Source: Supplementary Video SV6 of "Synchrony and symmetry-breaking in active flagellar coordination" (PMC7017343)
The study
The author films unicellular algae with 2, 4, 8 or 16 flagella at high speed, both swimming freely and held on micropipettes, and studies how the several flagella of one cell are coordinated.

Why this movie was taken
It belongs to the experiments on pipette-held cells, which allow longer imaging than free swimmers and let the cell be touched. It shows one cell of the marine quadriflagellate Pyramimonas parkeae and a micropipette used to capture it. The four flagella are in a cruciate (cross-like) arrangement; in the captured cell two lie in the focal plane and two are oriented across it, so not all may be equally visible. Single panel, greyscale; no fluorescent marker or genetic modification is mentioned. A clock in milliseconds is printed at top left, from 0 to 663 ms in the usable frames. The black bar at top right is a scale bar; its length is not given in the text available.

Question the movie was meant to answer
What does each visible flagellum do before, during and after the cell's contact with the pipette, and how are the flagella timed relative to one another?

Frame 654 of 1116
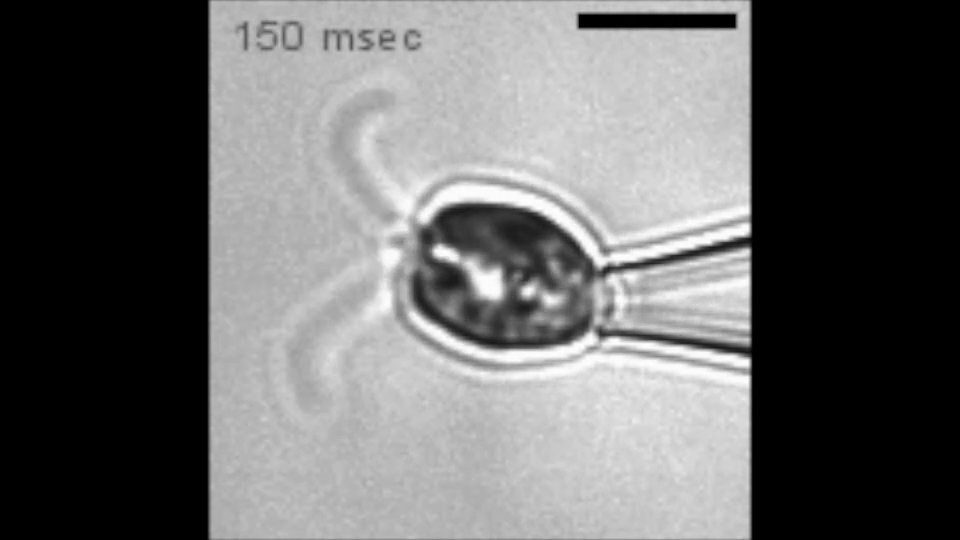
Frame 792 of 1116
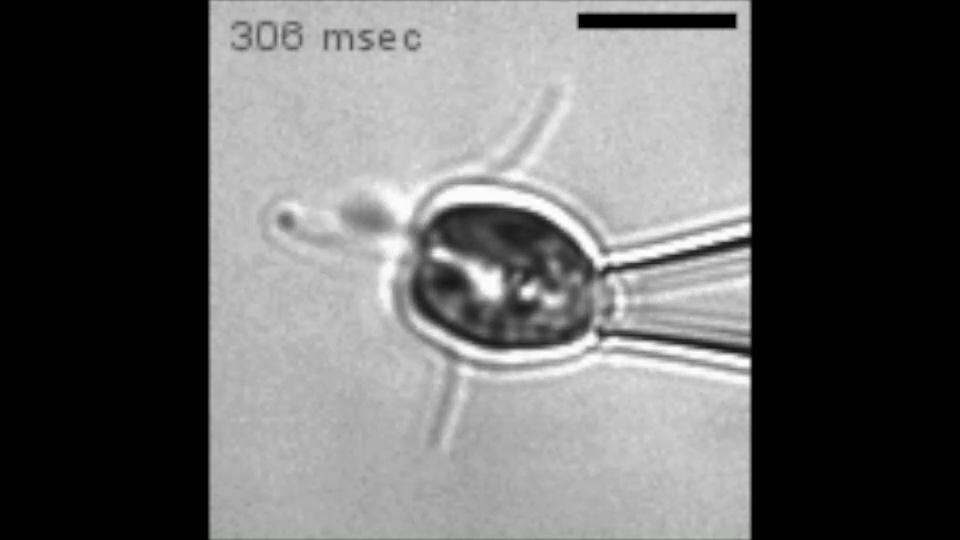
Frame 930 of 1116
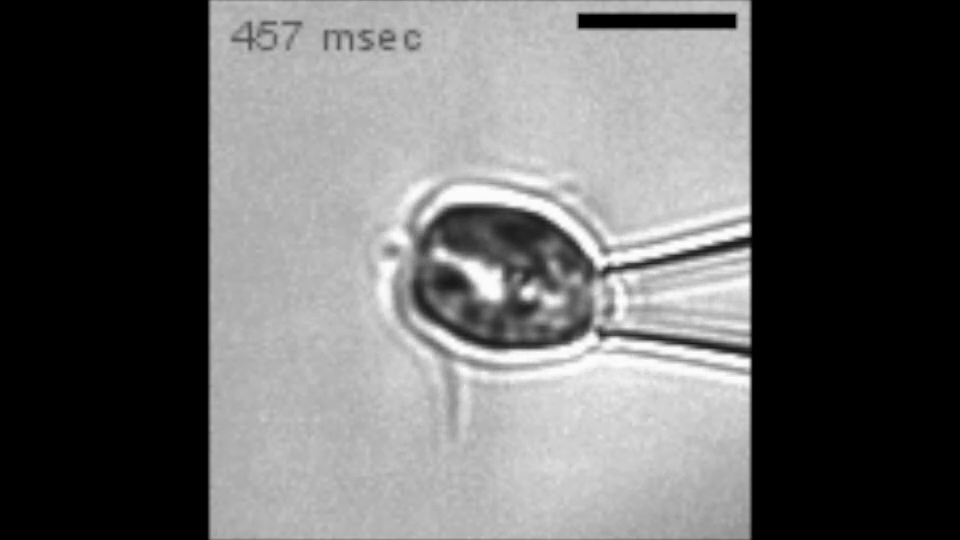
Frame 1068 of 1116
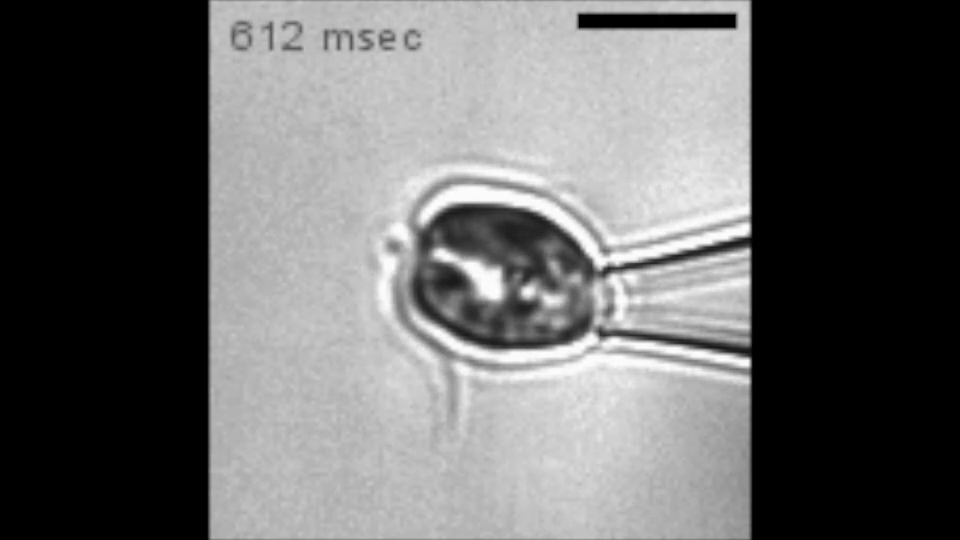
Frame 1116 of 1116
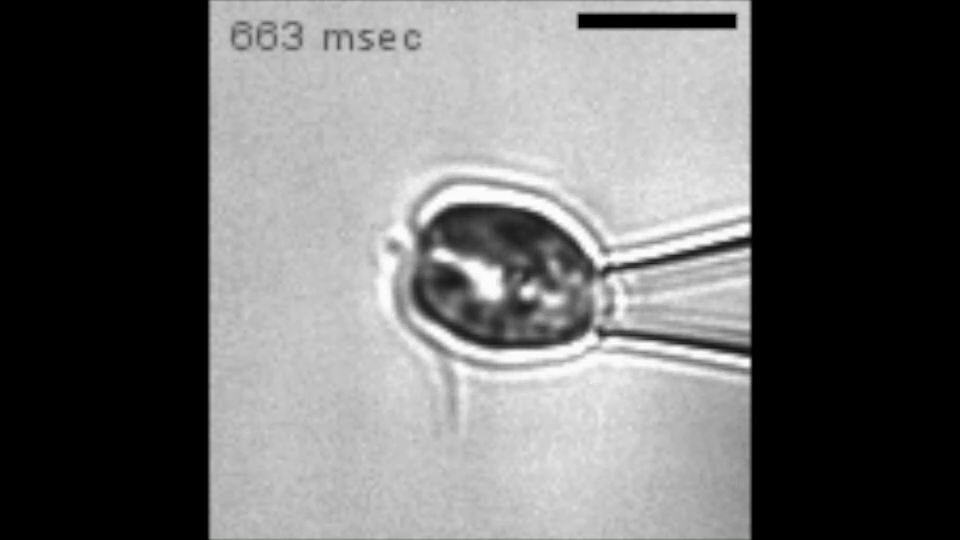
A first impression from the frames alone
Two in-plane partners stop by different routes: fading amplitude versus lengthening pauses. Seen: the lower-flank flagellum loses amplitude over many beats while staying in time at about 61 Hz. The upper-flank flagellum keeps making large strokes but at lengthening intervals: 16 ms, then about 18-20 ms, then about 26 ms. Its last stroke, only mildly weaker, runs from lift-off at 463 ms to folding at 477 ms, about a normal cycle, after a wait folded on the flank. The added time is therefore mostly a pause between strokes and not a slower stroke. Inference: one axoneme behaves like an oscillator losing drive, the other like an excitable system firing complete strokes ever more rarely. Two stopping modes in neighbouring flagella of one cell would be unexpected if a single uniform signal shut both down.

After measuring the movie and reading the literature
Two flagella of one alga stop differently
In the single stop filmed, in one pipette-held alga, one flagellum's strokes shrank over about six beats without slowing, while the opposite one kept making near-full strokes, slowed only after the others had stopped, rested briefly and made one last cut-short stroke.

A four-flagellate alga held on a pipette stops beating, and its flagella do not stop together. Do its two in-plane flagella also stop in different ways? In the only stop filmed (1 of 1, one cell) they look different, but no second stop exists to test it and coupling was not manipulated, so mechanism is inference.

The lower flagellum fades. Its reach is stable until about 237 ms, then falls over six beats from roughly 100 to 25 pixels, at near-constant timing to the opposite flagellum, about 60 Hz. Each beat swings less far forward before the power stroke begins. The last three are nearly equal, so this is not a smooth decay.

The upper flagellum keeps its amplitude. Its intervals are 16.5 +/- 0.5 ms, then 18.9, 20.1, 17.9 and 24.4 ms. Is the added time rest? The final gap is about twice normal in nine of nine measurement settings, and the 20.1 ms cycle also gains gap time in nine of nine. The 18.9 ms cycle does so only at the highest threshold. The 17.9 ms cycle goes against the reader: its gap is normal and its lift-off-to-mid-stroke time is longer. The last stroke is truncated, reaching 66-78 degrees instead of 90 or more, so it resembles a mid-fade lower beat more than an all-or-none spike.

Two facts were left out. The transverse pair stops at near-full reach by about 400 ms, in the very interval in which the upper slows. And at start-up, before locking to the lower flagellum, the upper also ran at 20.4 and 18.5 ms, while the lower ran at 13-16 ms. So in this cell the upper is slow in both unlocked periods and fast when locked. That favours coupling: partners hold a weakening flagellum at the shared frequency, so it can only shrink, while an unentrained upper reverts to a slower rhythm. Against this, partners were already beating during the slow start-up, and the 24.4 ms gap exceeds any start-up interval, so weakening must be added. An excitable-axoneme reading survives only on that one pause.

The paper states that termination is not simultaneous and plots phase bars in figure 4d; late lengthening of f3 can be read there, amplitude cannot. Figure 2 and supplementary figures S2-S3 add nothing on it. The nearest separate paper opened reports sequential deactivation in Pyramimonas octopus. What is left as new is a detailed description of one stop.

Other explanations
(a) Reader's view: failing oscillator versus excitable axoneme, about 0.15. For: final gap robust in 9 of 9 settings with a visible rest; sweep speed unchanged in the first three slow cycles. Against: one clear pause only; the 426-444 ms cycle stretched in the stroke, not the gap; last stroke truncated, not all-or-none; similar 18-20 ms cycles at start-up; slowing coincides with loss of partners. (b) One shutdown process in all flagella, differing only in timing and speed, about 0.18. For: both end in truncated recovery; early recovery along the flank is hard to see, so a slow recovery may pass as a pause. Against: no amplitude fade in the upper before its last stroke. (c) Geometry or contact of the held cell, or out-of-plane turning of the lower, about 0.10. For: the lower rests with its distal part projecting. Against: it beat fully in the same place just before and stays in focus. (d) Sampling or splice artefact, under 0.02: 2.2 ms sampling cannot turn 16 ms into 24.4 ms and the clock is continuous.

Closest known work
Nearest, opened: PMC7017343 (source), very probably the same event; staggered stopping known. Left as new: the lower's amplitude fade at constant frequency, the upper's final rest and truncated stroke, and the upper's 18-20 ms period whenever unlocked. PMC7616082 (opened, passages): P. octopus stops by 'sequentially deactivating subsets of flagella', excitability, slow deactivation; differs in species, and the passages read give no per-flagellum amplitude and dwell in stopping. PMC7616081 (opened, passages): Chlamydomonas interbeat intervals and amplitude-period correlation; no such stop in passages read. PMC11098555 and PMC3973360 (abstracts only): unequal Chlamydomonas flagella kept synchronous by coupling; close to the entrainment account, not about stopping.

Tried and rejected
Region-threshold fold times failed in several cycles and were dropped. A first lower-flagellum tracker locked on the cell edge or background and was replaced by per-beat reach plus viewing every decoded frame; reach before about 120 ms is contaminated by shading. The single-threshold lift-off of 5.2 ms for the 444 ms stroke did not survive the multi-threshold test. A first activation tracker missed one stroke and gave a false 38.7 ms interval, corrected to 20.4 + 18.5 ms. Transverse-region motion near 421 and 439 ms is the upper's recovery arc, not a transverse beat.

